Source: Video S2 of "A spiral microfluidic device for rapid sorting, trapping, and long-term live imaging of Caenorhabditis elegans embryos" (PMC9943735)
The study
The authors build a transparent PDMS-on-glass device with a spiral channel (1.6 mm wide, 53 µm high) and 20 side cavities along its outer wall, designed as hydrodynamic traps. A mixed population of C. elegans embryos, larvae and adults in M9 buffer is pumped through it, with the aim of holding embryos for long-term imaging.

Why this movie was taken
It is part of the basic test of the device, looking at embryos near one side cavity. After a title card there is a single transmitted-light, greyscale view with no fluorescent marker. The long curved line is the channel wall, and the narrow passage opening from it is the side cavity (front section 20 µm wide, narrowest part 15 µm; embryos about 30 µm in diameter). Playback is labelled 0.5× speed; a printed clock, probably hours:minutes:seconds:frames, reads 00:00:02:03 at the end. No scale bar is seen. Strain (probably wild type) and flow rate (probably 1 mL/min) are not stated for this movie.

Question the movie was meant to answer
What do embryos carried by the flow do when they reach a side cavity?

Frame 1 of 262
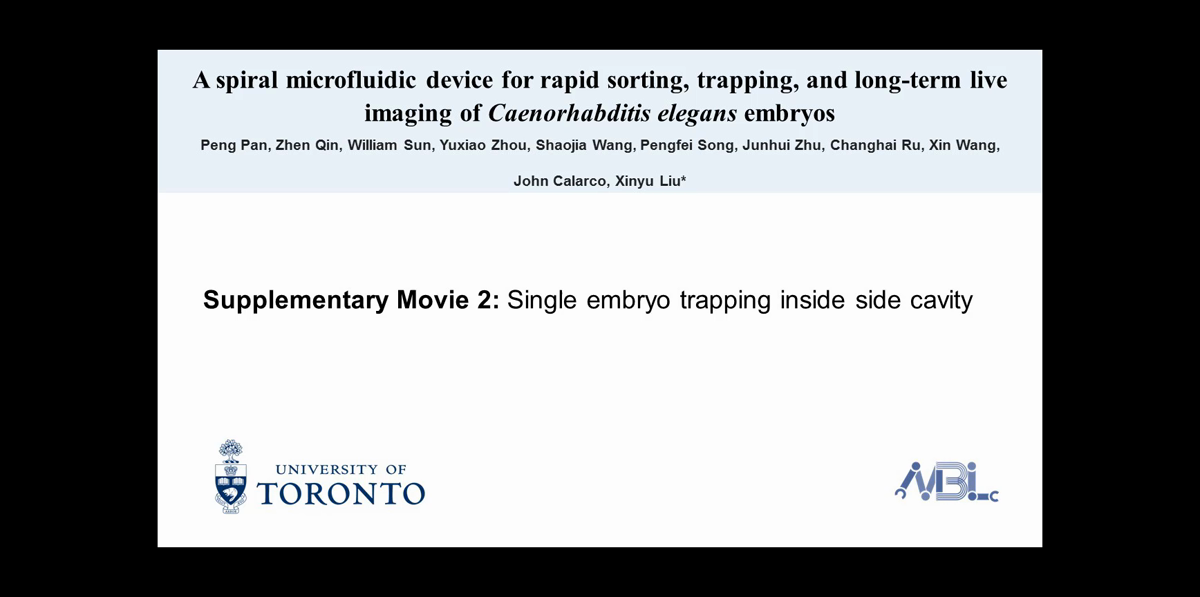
The system is a population of C. elegans embryos carried in M9 buffer past a dead-end-sized obstacle: a side passage narrower than they are. From other work, each embryo is an ellipsoid about 50 µm long and 30 µm wide, enclosed in a layered eggshell whose chitin gives it stiffness and whose inner permeability barrier shields the dividing cells from the medium. Yolk laid down by the mother fuels development, so an embryo can be held in plain buffer until it hatches. Before its muscles work it cannot move itself, and even later it only twitches and rolls inside the shell, so its path is set by the fluid, whereas larvae and adults can also bend and swim.

An embryo drawn toward the cavity should meet an entrance of 20 µm narrowing to 15 µm. The test is whether flow into that passage seats the embryo there, whether the shell resists being squeezed through, and whether the main stream or a neighbour dislodges it.

No embryo is visible yet. This frame is only the title card, which announces "single embryo trapping"; that is the authors' description, and the starting positions and developmental stages of the embryos remain unknown.

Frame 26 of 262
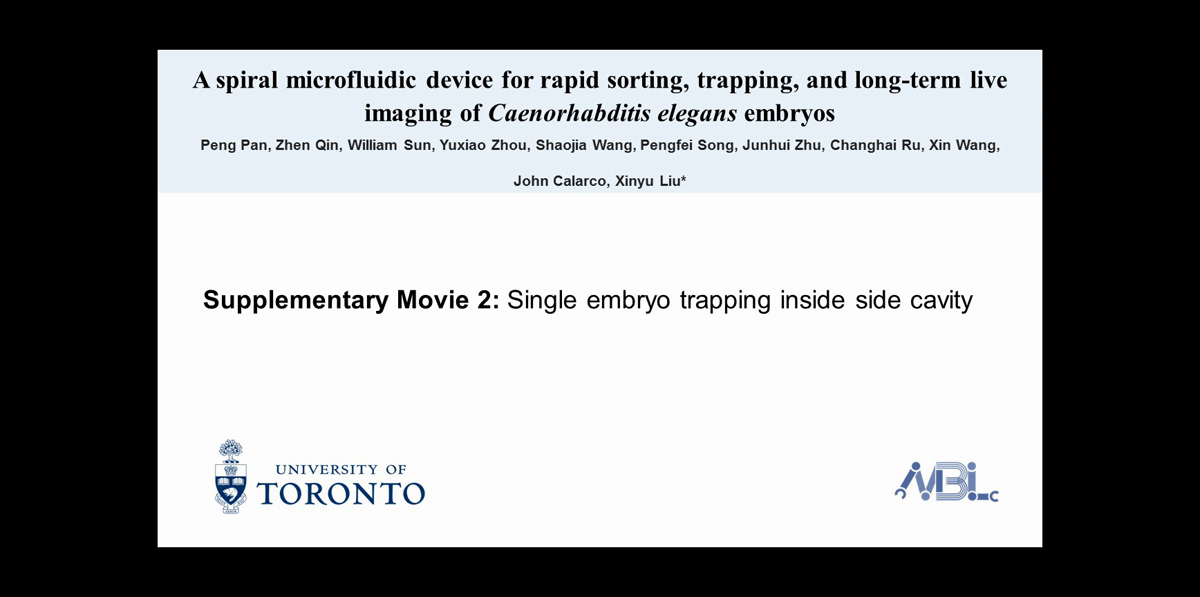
The embryos are still out of view: the title card is unchanged through this interval, so nothing has yet been learned about how they approach, enter or resist the side cavity. These frames are not part of the experiment and should not be counted as time an embryo spent in the flow or in a trap.

The recording that follows is likely to cover only a couple of seconds, given the final printed clock. In other work, even the rapid early cleavages of C. elegans take many minutes per cycle at room temperature, so an embryo should show no developmental progress on that scale. Any change in its position, orientation or outline will therefore most likely reflect fluid forces and contact with the wall acting on the eggshell, with brief muscle twitching a possibility only in late-stage embryos.

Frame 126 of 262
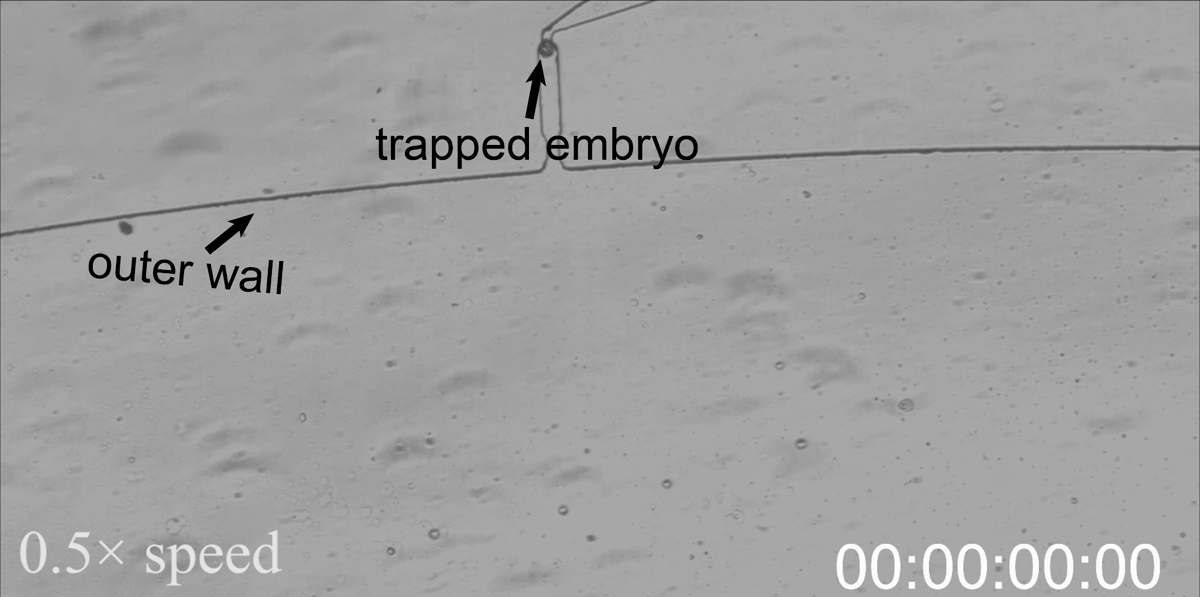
One embryo is already held inside the side cavity when the clock reads zero, so its capture happened before the recording and its route in was not seen. The labelled embryo sits at the inner end of the passage, well away from the main channel, where the walls pinch before opening into a wider space. Fluid leaking through that neck probably pushed it inward until the stiff eggshell could go no further. It looks round and nearly as wide as the passage, so it may be seen end-on, or be squeezed by the walls; this view cannot separate the two.

My earlier picture of a dead end stopping embryos at its mouth looks wrong: this passage continues beyond the neck and admitted an embryo along its length.

A compact dark body lies beside the outer wall in the main channel. It is roughly 24 by 18 µm, too small for an intact embryo lying on its side, and shows no internal structure, so it is more likely debris than a second embryo.

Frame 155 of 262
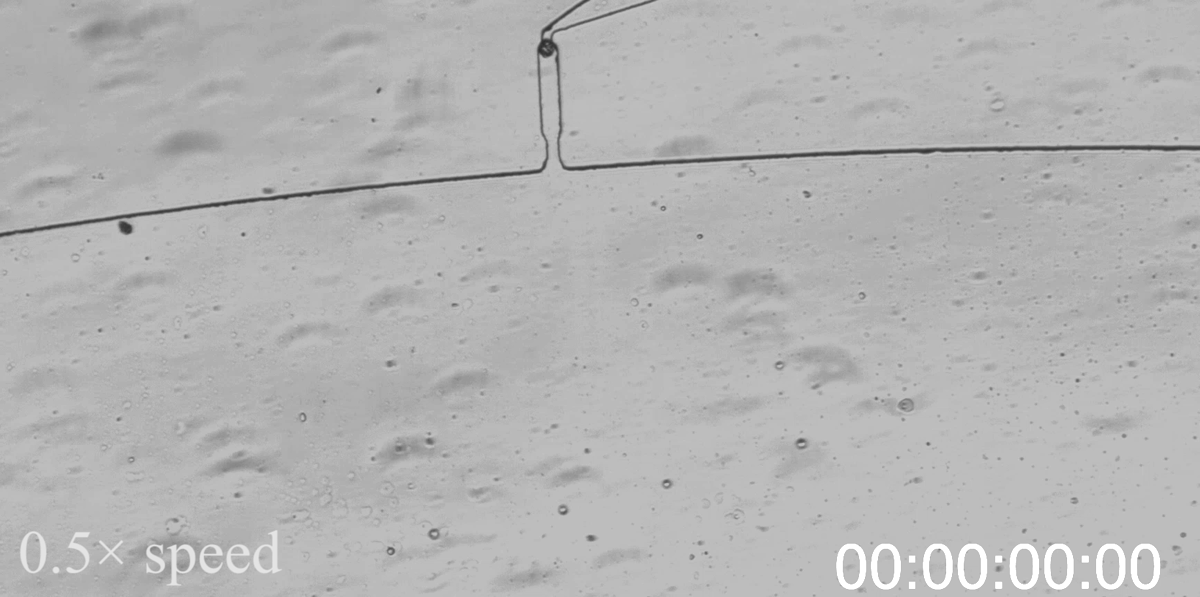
The embryo has not moved from the inner end of the side cavity, but the clock still reads zero, so this is probably a held opening image. Its stillness cannot yet be counted as resistance to flow, and the same applies to the dark body by the outer wall.

With the labels gone, the passage shows a narrow mouth, a wider straight section, and then the pinch where the embryo sits. The embryo is about half as wide again as that mouth, roughly 28 µm against 19 µm. If it came in from the main channel, its eggshell, the soft PDMS walls or both probably gave way briefly under fluid pressure, then recovered. That is plausible: in indentation tests, untreated shells could be pressed in by about 14 µm before they broke (PMC7196560). The inner pinch, narrower still, would be what stopped it. My earlier picture of a shell too stiff to be squeezed therefore needs softening: it may deform enough to pass one constriction but not the next. The same mouth could then hinder escape, although neither entry nor attempted exit has been seen.

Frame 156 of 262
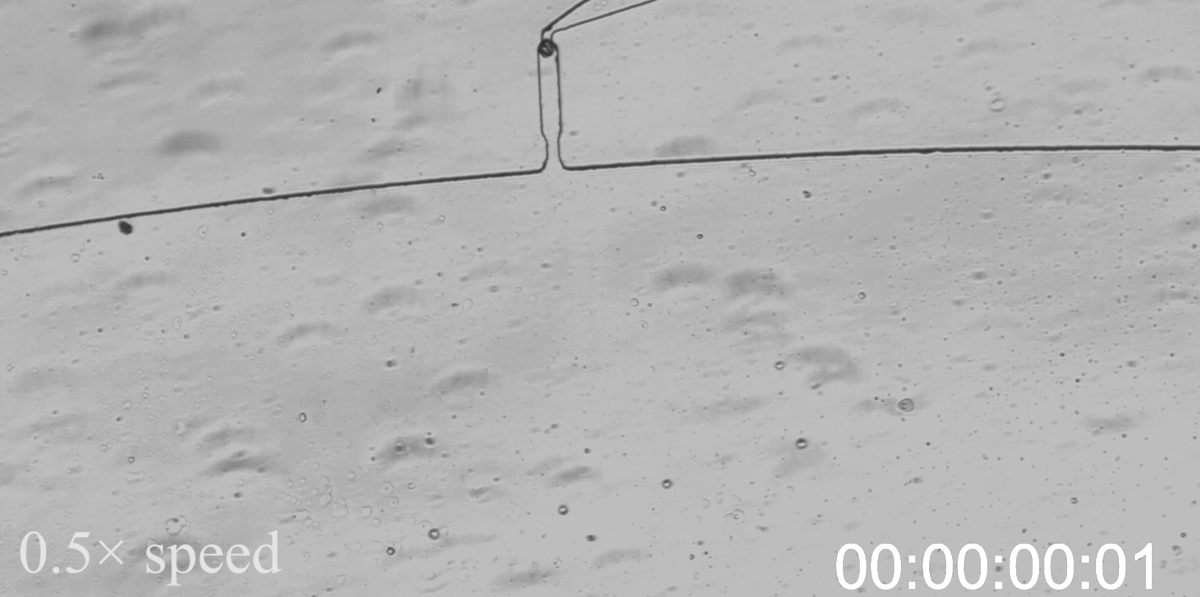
The trapped embryo stays seated at the inner pinch as the clock makes its first tick, so the live recording has now begun. One tick is only a few hundredths of a second, too short to show that the embryo is stably held, and its outline shows no squeezing or recoil.

The dark body beside the outer wall also stays put, which is more telling. At the probable 1 mL/min, M9 would average roughly 0.2 m/s in a channel this size, enough to carry a free embryo several millimetres in that time. Either this body is stuck to the wall or the flow here is much slower than assumed. Most specks in the channel are equally still, so they are probably attached to its surfaces and do not trace the fluid. A body that does not move with the stream cannot test whether an occupied cavity draws embryos in.

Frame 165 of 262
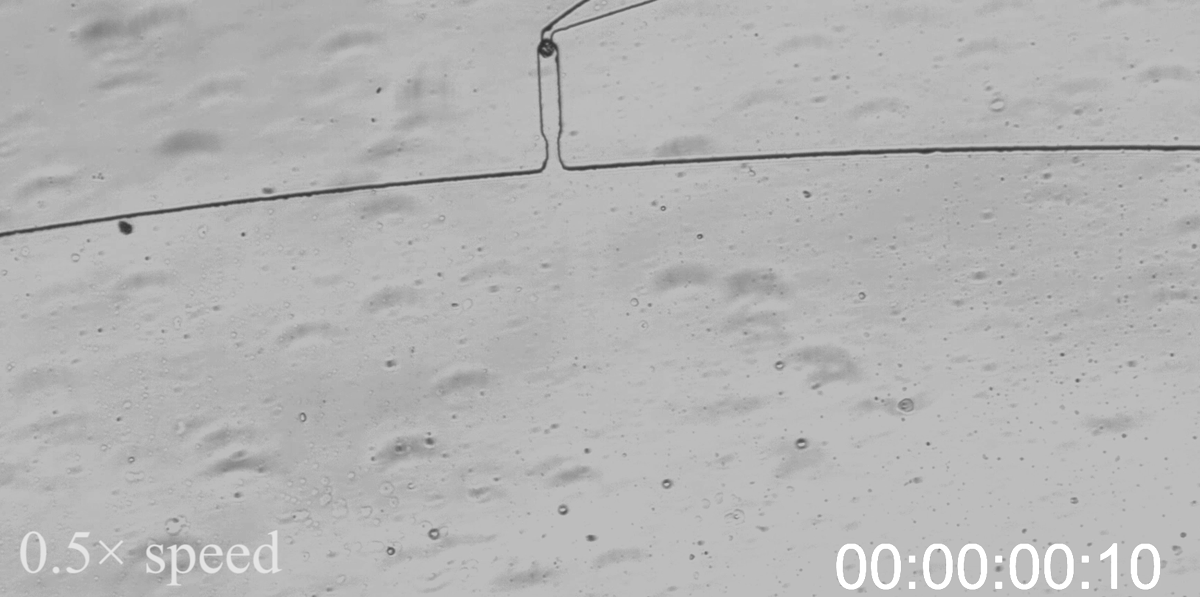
The embryo remains seated at the inner pinch through nine more clock ticks, probably a third of a second or so if the last field counts video frames, with no shift, rolling or change of outline. It is at rest: either leaking fluid pushes it against the neck and the walls push back equally, or it is simply wedged there and would stay without flow. No twitch is visible, but a third of a second is too short, and the embryo too small here, to tell its stage.

The dark body by the channel wall and the surrounding specks also keep their places, which strengthens the view that they are stuck to surfaces. Nothing drifting freely has passed, so the frames do not show whether M9 is flowing. The embryo's stillness therefore shows it is stationary, but not yet that the trap resists a current; an arriving embryo would be the real test.

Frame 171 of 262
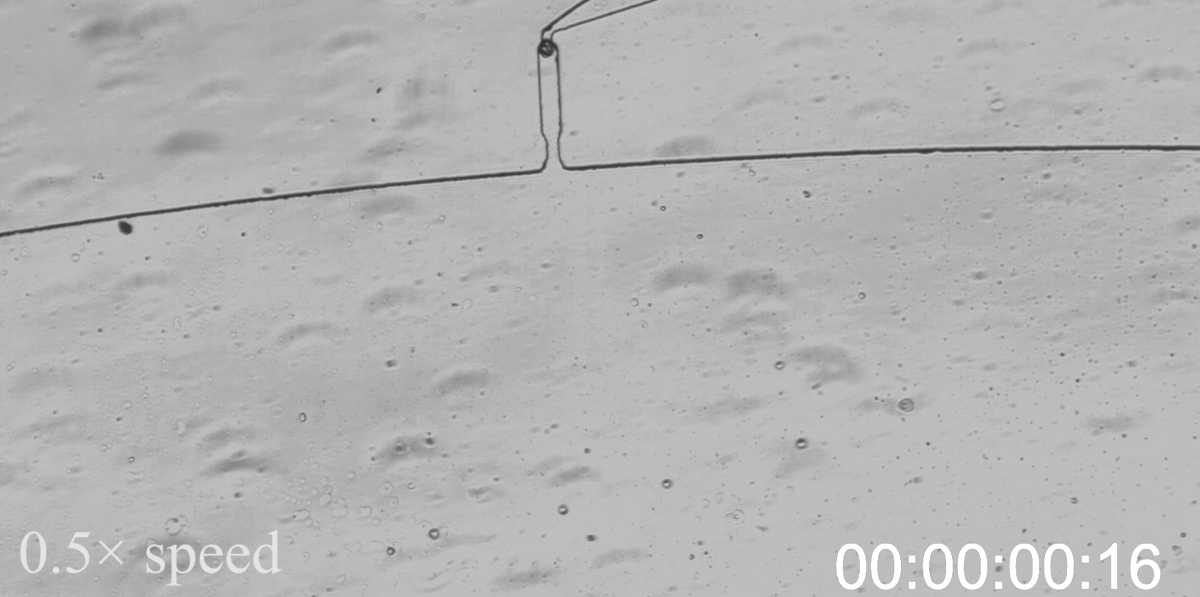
The embryo stays seated against the inner pinch through six more clock ticks, without sliding, turning or changing outline, so whatever forces act on its eggshell remain balanced. Inside that fixed outline its bright patches have grown slightly brighter, while the stuck dark body and the passage walls look the same. The contents may be shifting a little, or the whole embryo tilting by a very small amount; the change is too slight to choose between them. No second embryo reaches the cavity.

The lack of passing embryos says less about flow than it might seem. At the probable 1 mL/min, an embryo in mid-channel would cross this field, roughly 2 mm wide if the trapped embryo is about 30 µm across, in about a hundredth of a second. It could slip between frames or leave only a faint streak, and none is evident. M9 may therefore be still, or moving fast with nothing visible in it. Only an embryo slowed near the wall, or a shift of the trapped one, would settle which.

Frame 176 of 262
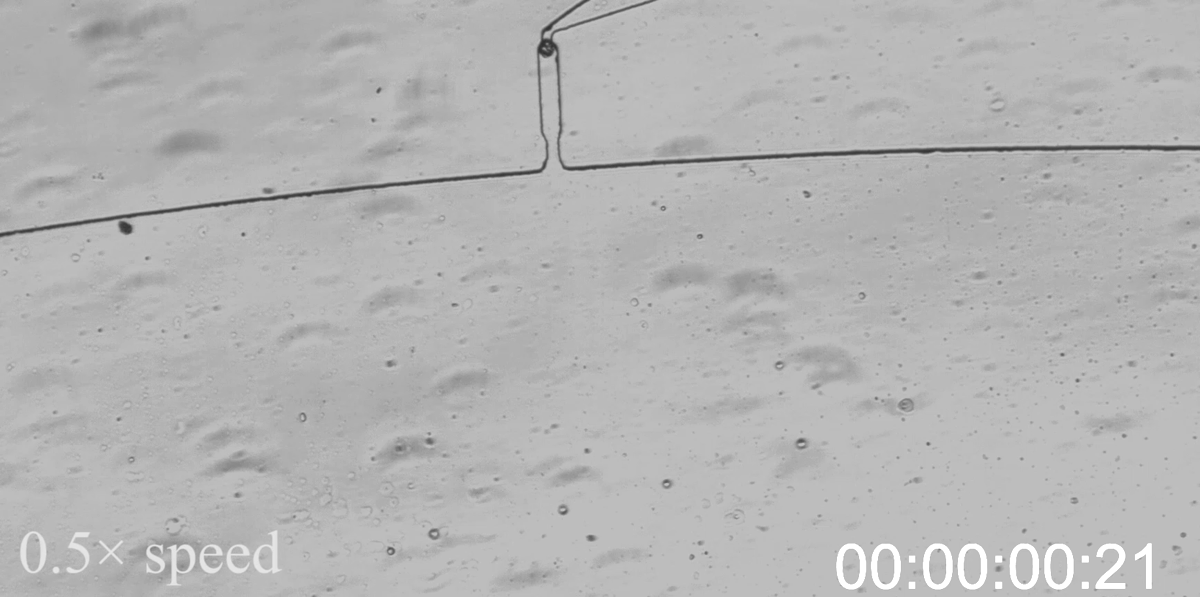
The embryo does not visibly change over five more clock ticks: it stays against the inner pinch with the same round outline, and no other embryo approaches the cavity. By the printed clock it has now been at rest for 21 ticks, probably a little under a second, which is still too short to separate a firmly wedged embryo from one pressed in place by a leak.

What the embryo may be doing, simply by sitting there, is acting as a plug. In other hydrodynamic traps, an object lodged in the neck raises the resistance of that path, so less fluid enters and later arrivals tend to be carried past. If that holds here, the main stream should sweep the next embryo by the mouth. The seal may be incomplete, though, because a rounded eggshell in a passage about 53 µm high probably leaves gaps at the corners for M9 to leak through.

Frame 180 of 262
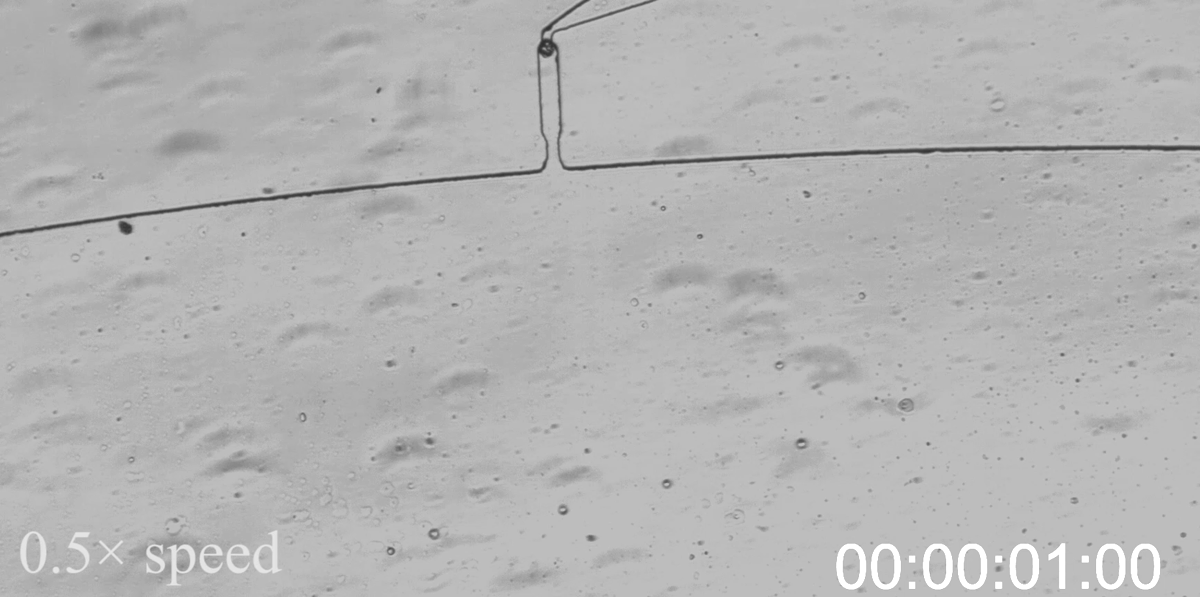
The embryo completes its first clock second without visible change, still seated at the inner pinch with the same outline, and no other embryo reaches the cavity mouth. The clock rolls over after 24, confirming that its last field counts 25 ticks per second. Because the movie is labelled half speed and the clock advances one tick per frame, the true elapsed time could be only half a second if the clock follows playback, so my earlier conversions of ticks into time may be up to twofold too long.

Either way, the embryo shows no drift toward the channel and no slip through the neck, so it is not creeping measurably on this scale. Contact with the walls probably supports its eggshell, but whether a leak also presses it inward remains untested, because nothing visibly drifts to reveal a current.

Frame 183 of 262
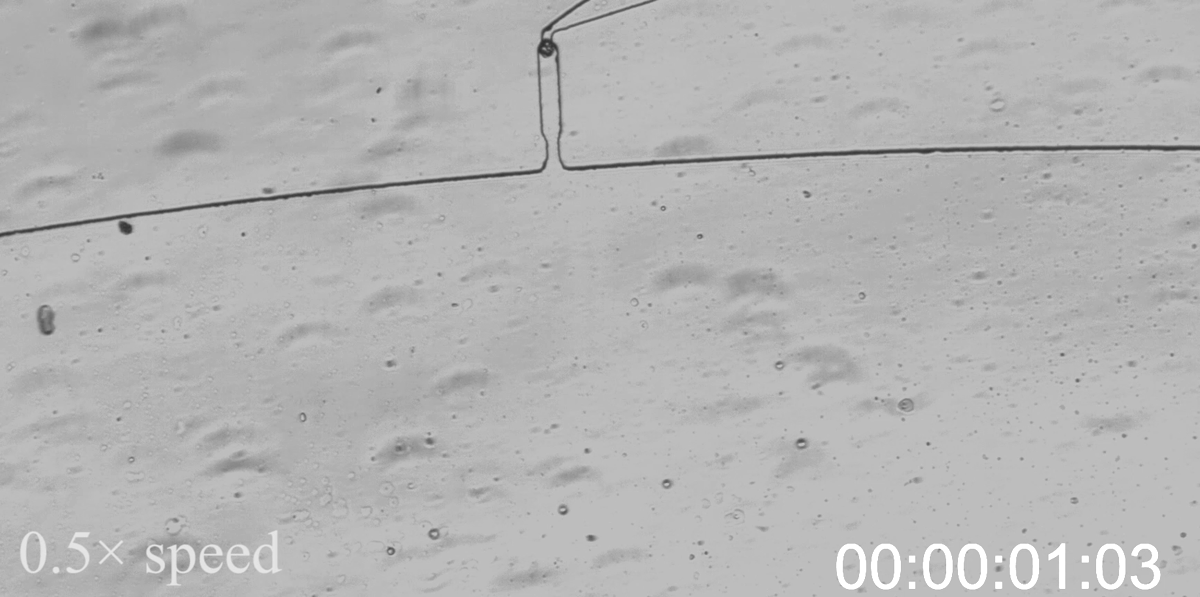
A second embryo has now been carried into view in the main channel upstream of the cavity, the first direct sign that M9 is flowing. It is absent at the tick before and then lies well inside the field, so it must have covered at least about 80 µm in one frame interval if it crossed the near edge. That is probably a few millimetres per second or more, but one position cannot fix its speed. Its sharp outline argues against the 0.2 m/s I considered, unless the exposure was very brief.

Its long axis lies across the channel, as can happen when shear tumbles an ellipsoid. It is elongated while the trapped embryo is round and about as wide as this one's short axis, which favours the trapped embryo being seen end-on. The newcomer is probably 150 µm from the outer wall, so entering the cavity would require substantial sideways movement. The trapped embryo does not shift.

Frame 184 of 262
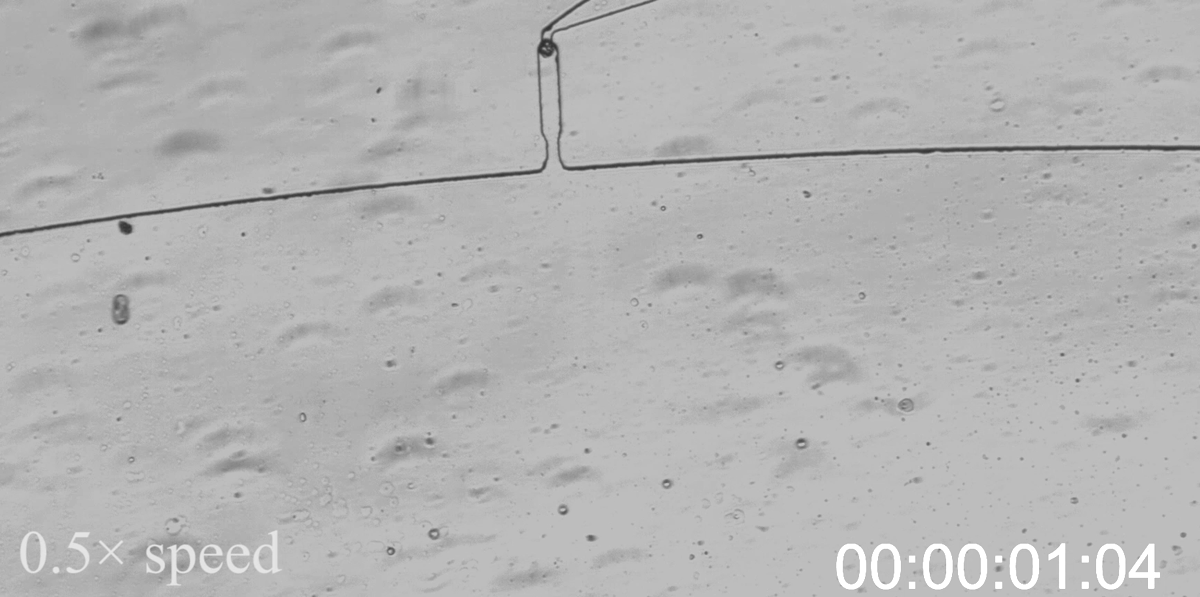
The second embryo is being swept along the channel toward the cavity, having moved about 125 µm in one clock tick, taking its own length as about 50 µm. That is roughly 3 mm/s, or twice that if the clock follows the slowed playback, and explains why it seemed to appear from nowhere a tick ago. It is also far below the 0.2 m/s I considered, so the flow is probably much weaker than 1 mL/min, unless this embryo is slowed by riding close to the floor or ceiling.

It follows the wall's curve, staying about 150 µm away, so nothing is yet drawing it toward the cavity. Its long axis remains across the channel, making my tumbling suggestion less likely; it may instead be rolling like a log in the shear between floor and ceiling, though one step cannot show this. The dark body stays put as the embryo passes, confirming it is stuck, and the trapped embryo holds its seat in moving fluid.

